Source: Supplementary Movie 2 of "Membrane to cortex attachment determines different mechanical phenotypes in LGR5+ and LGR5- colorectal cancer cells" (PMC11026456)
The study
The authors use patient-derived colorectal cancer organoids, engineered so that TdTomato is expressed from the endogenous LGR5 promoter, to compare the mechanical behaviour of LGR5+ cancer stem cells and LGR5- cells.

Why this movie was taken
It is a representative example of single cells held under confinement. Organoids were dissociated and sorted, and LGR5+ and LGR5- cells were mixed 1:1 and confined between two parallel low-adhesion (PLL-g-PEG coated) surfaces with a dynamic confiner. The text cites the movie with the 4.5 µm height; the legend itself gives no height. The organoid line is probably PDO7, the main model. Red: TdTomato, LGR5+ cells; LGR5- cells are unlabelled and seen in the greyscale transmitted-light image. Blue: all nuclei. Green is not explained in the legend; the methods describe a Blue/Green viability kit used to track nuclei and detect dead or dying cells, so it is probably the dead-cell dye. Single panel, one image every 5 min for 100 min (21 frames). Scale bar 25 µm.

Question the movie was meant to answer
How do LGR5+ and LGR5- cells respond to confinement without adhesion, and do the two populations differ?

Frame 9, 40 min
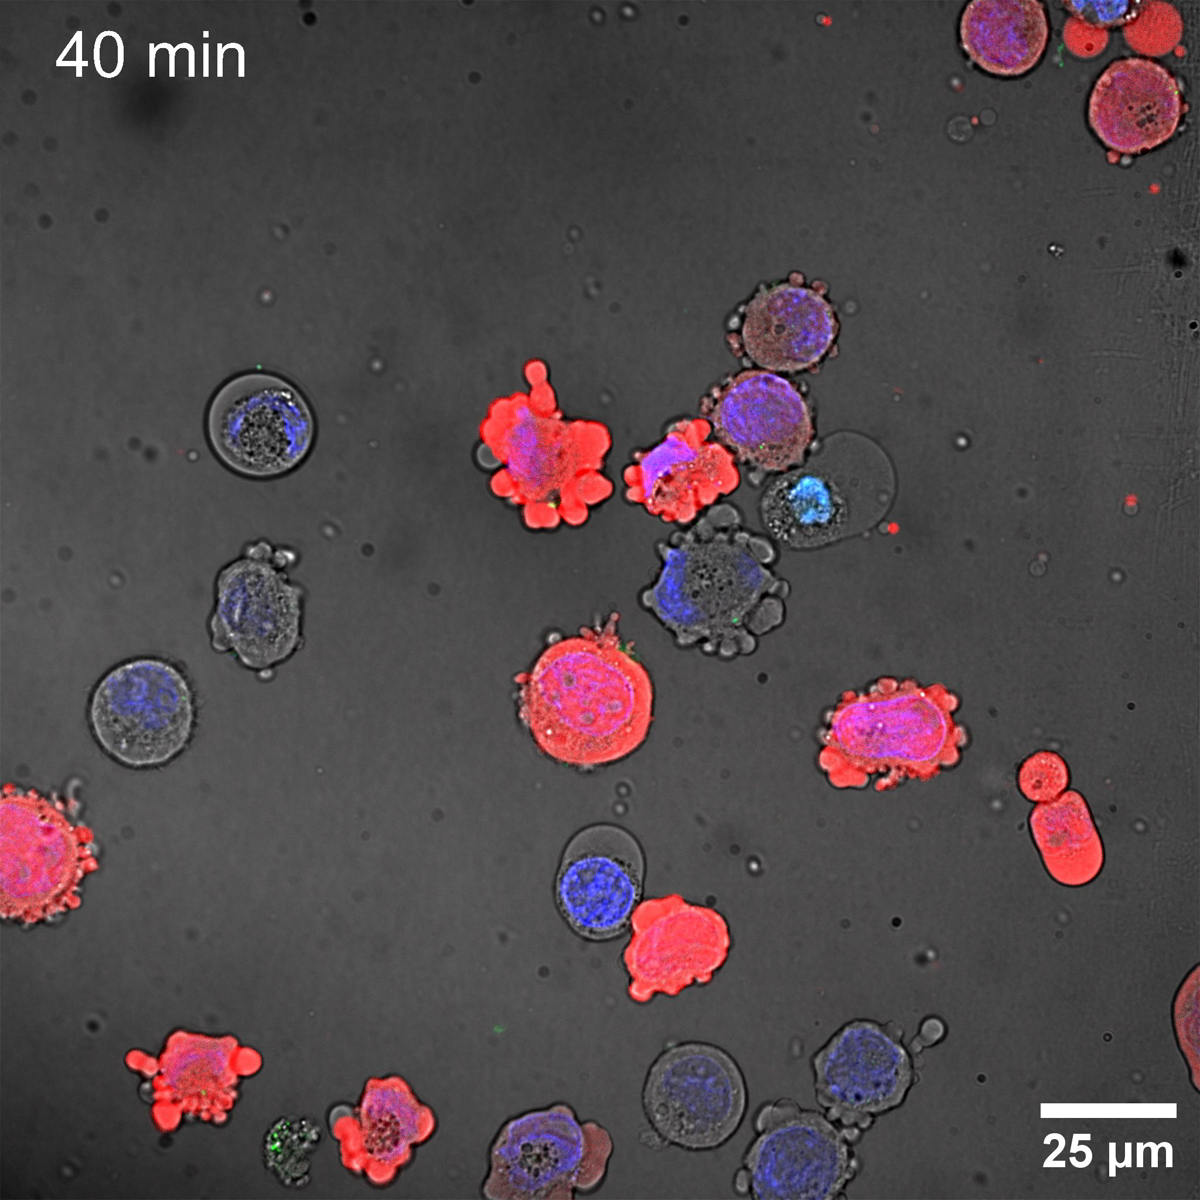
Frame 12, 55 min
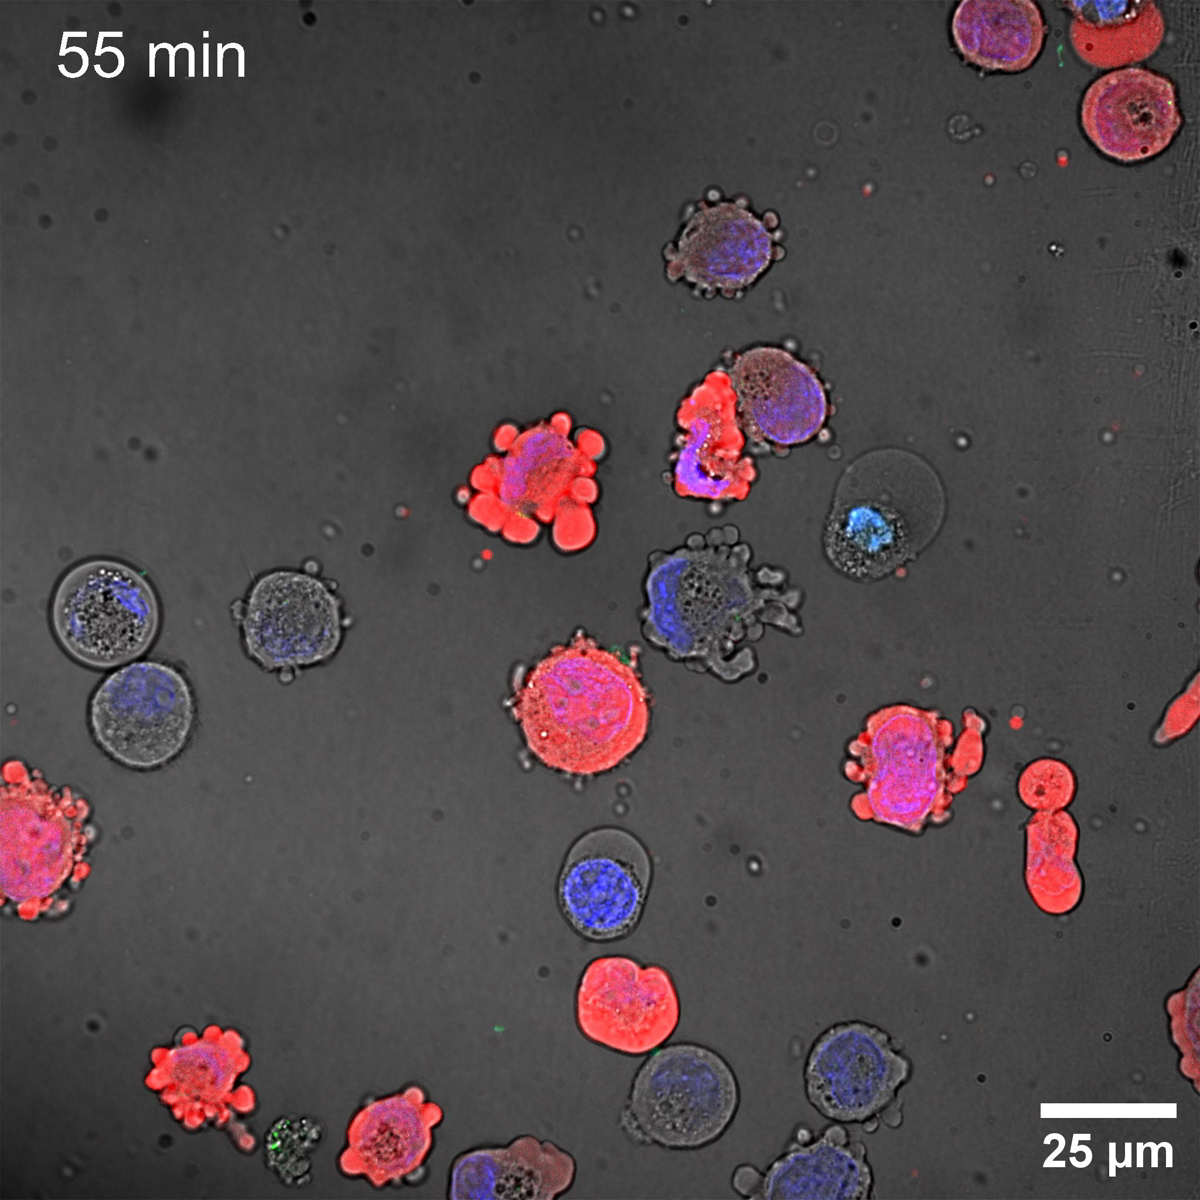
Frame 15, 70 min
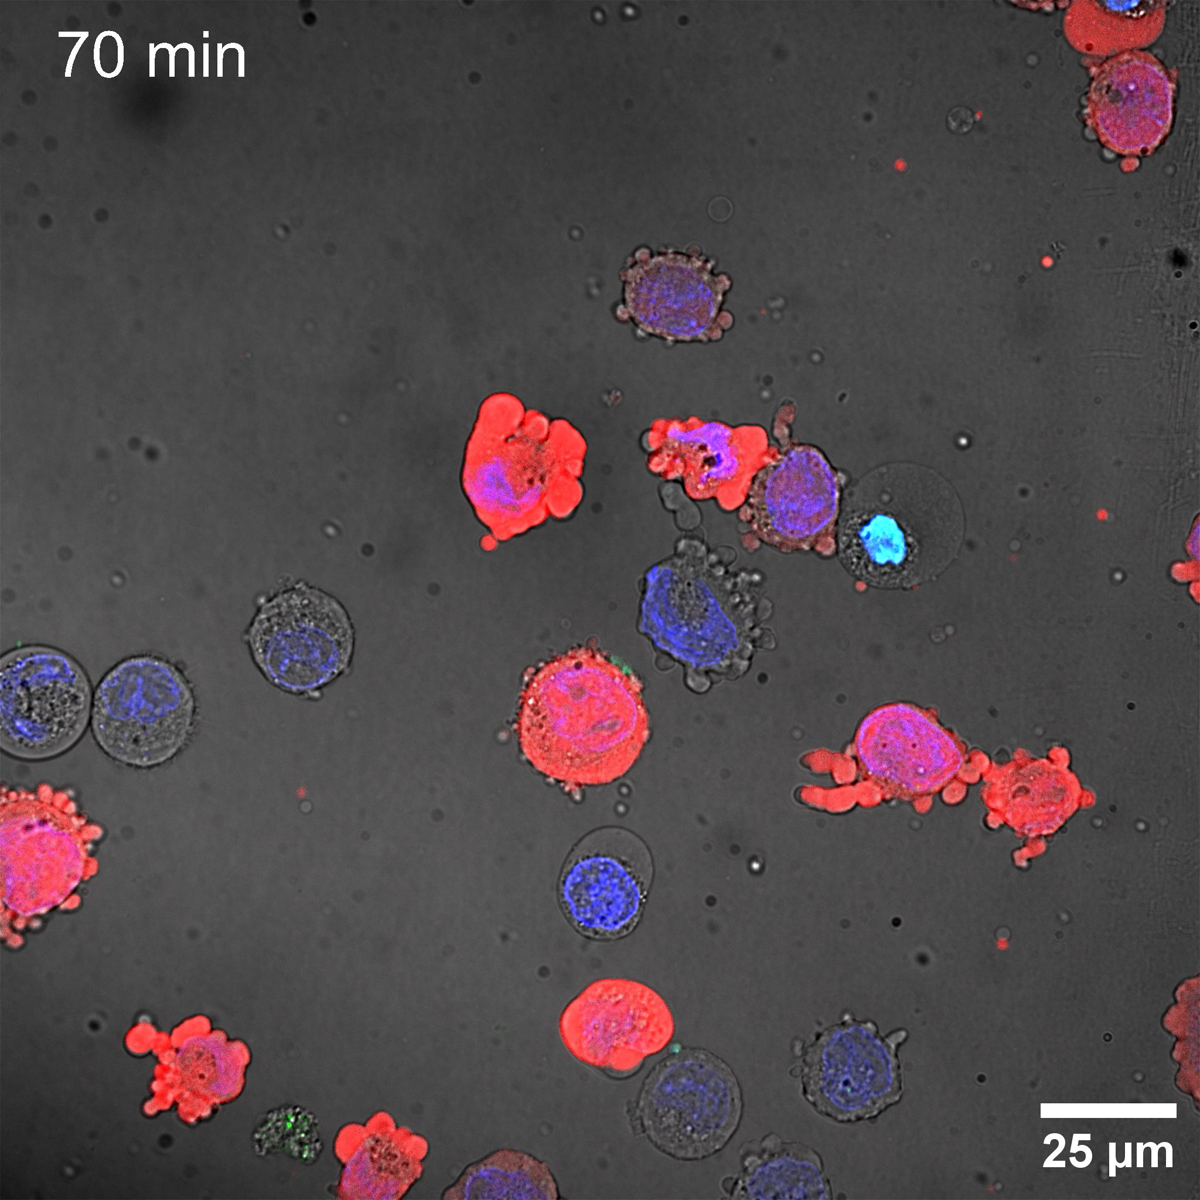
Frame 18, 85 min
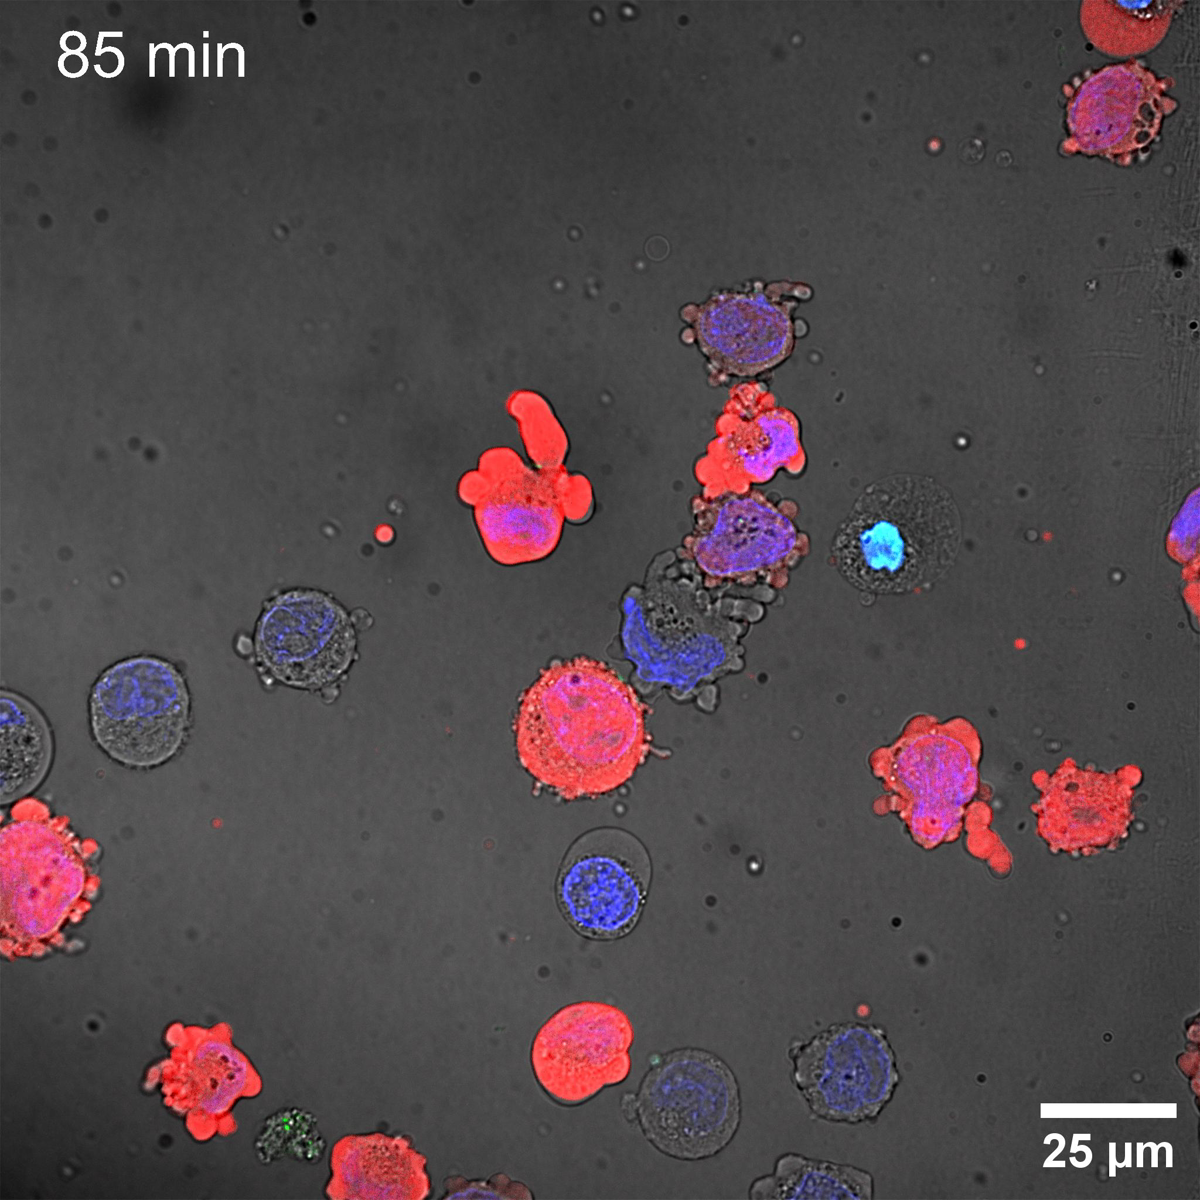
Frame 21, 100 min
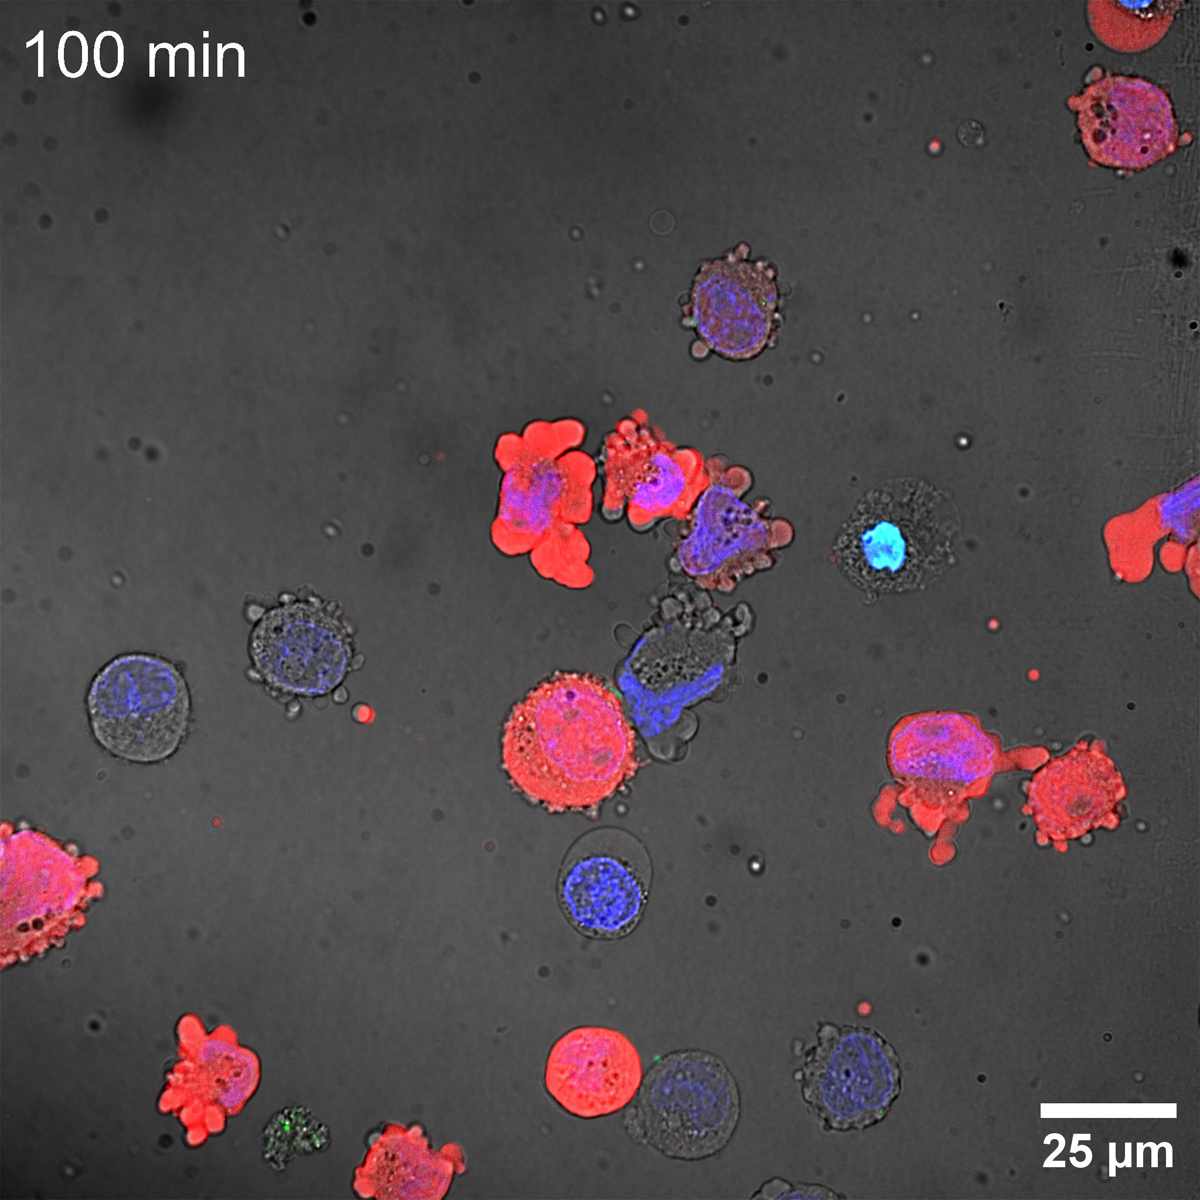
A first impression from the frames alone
A rare fast, stable-lobed LGR5+ cell on a low-adhesion surface. Seen: an elongated cell with a smooth broad lobe, mid-body nucleus and crumpled narrow end appears in one image only; earlier notes infer about 10 µm/min or more to enter and leave. Other tracked cells mostly change shape without travelling. Established: confinement can induce stable-bleb migration driven by cortical flow and friction, but zebrafish progenitors in that state did not move on PEG. Inference: either these tumour cells find enough friction on PLL-g-PEG, the coating is patchy, or the cell was carried. If self-driven, a small fast subset could be missed by population averages and by 5-min sampling.

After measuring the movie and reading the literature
A tumour stem-like cell dashes through unseen
One brightly LGR5-positive tumour cell crossed the field so fast that it was caught in a single image; its shape and a mismatch between its red and transmitted-light outlines suggest it was crawling towards its smooth lobe, as one LGR5-negative cell does in another movie, but being carried by flow is not excluded.

What could not be tested comes first: there is no flow marker, no myosin or actin label, and the order of the red and transmitted-light exposures is unknown. Propulsion is therefore inferred from one cell in one image.

The cell is real. At 75 min a bright LGR5+ cell about 38 µm long, one of 12 red objects in the frame, lies in open space with a smooth lobe, a mid-body nucleus and a granular rear ending in a curled tail. Its place is empty in the images before and after, while specks and neighbours are continuous. To come and go it had to cover about 66 µm or more in 5 min, roughly 13 µm/min, against a median nuclear step of 0.34 µm/min.

The image also holds a clue to motion. The transmitted-light outline lies about 10 px beyond the red one at the lobe and 5-6 px at rear and tail, with little displacement at the sides. The fitted shift, 1.2 µm, is the largest of 221; six intact objects in the same frame shift 0.8-1.3 px. If red came first, the whole body was moving towards its lobe. Against this, an edge-cut cell and one intact blebbing cell reach 5.6-5.7 px in other frames without such travel, so the shift supports but does not prove movement.

Carriage by flow remains possible at about 20%. At 60 and 65 min round, unpolarized cells appear and vanish at the edges. The best comparison favours crawling: one LGR5- cell in Movie 4, with the same architecture, moves lobe-first at 6.0-10.6 µm/min among nearly static cells. No second fast LGR5+ cell was seen in 4 other movies. I put self-driven movement at about 70%.

The PEG puzzle is smaller than the first reader thought. Ruprecht and colleagues found stable-bleb cells immobile on PEG under agarose but motile between two coated glass plates, including PEG.

The paper names polarized blebs, reports LGR5- cells as faster and points out the fast LGR5- cell; velocities plotted for PDO7 reach about 3 µm/min in both groups. I found no mention of this LGR5+ passage, though Fig. 5 was not viewed. Tracks were built by proximity and inconsistent ones discarded, so a one-frame cell should leave no velocity.

What remains new is modest: one example of a known migration mode, probably, in an LGR5+ cell. It says nothing about how common this is or whether sampling favours either population. Imaging every 5-10 s with beads and a myosin marker would settle it.

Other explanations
1. Passive carriage by flow, about 20%; not directly tested. For: a round, barely polarized reddish cell is at the top at 60 min and absent at 55; a similar round cell is at the left edge at 65. Either way an unpolarized cell moved several µm/min; if one cell, about 39 µm in 5 min (my arithmetic on). Identity uncertain (red median 64 versus 112; nucleus seen only in the second). Free red vesicles change place every frame. Against: neighbours barely move, the offset lies along the cell's own axis, and the Movie 4 match. Stuck specks cannot report flow. 
2. Front bleb growth in a stationary cell, about 2%. Against: rear and tail also shift, and the cell is gone 5 min later. 
3. Misregistration, splice or displacement out of the plane, about 4%. Against: six intact objects register and specks are continuous. 
4. Excursion of the known right-edge cell, about 2%: that cell is visible in the same frame. 
Remainder unassigned. Patchy coating is a reason for friction, not a rival to self-driving; untested.

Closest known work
Nearest, opened: PMC11026456, the source. Same assay and bleb class, with a fast LGR5- cell highlighted. Left as new: one LGR5+ cell passing at about 13 µm/min or more, above every velocity plotted in the figures viewed (which may be track averages). 
PMC4328143 (opened): zebrafish stable-bleb cells, about 17 µm/min confined on fibronectin; similar shape and speed, other cells. Non-motile on PEG under agarose, but highly motile between two coated glass plates including PEG, so the first reader's contrast is only half right for this two-plate geometry. 
PMC4522647 (opened): A375 leader-bleb migration without adhesion, 1.15 ± 1.02 µm/min; same mode, much slower. 
PMC8253594, PMC13364714, PMC12019219: not opened, abstracts only. Liu 2015 was searched for and not found.

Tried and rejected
Flow from free red vesicles: failed, they cannot be matched between frames. Round cell at 60-65 min as a flow marker: identity and offset inconclusive. Outline fits: unreliable for edge-cut or weak cells, and one intact cell in frame 21 gave 5.6 px without travelling, so frame 16 was measured directly at front, rear, tail and sides. The red signal is computed as red minus green and is altered where transmitted light saturates, so granules were not used. Scale-bar detection failed for Movie 5; no speeds are given. A check crashed and was repeated as a check. Channel lag could not be calibrated.

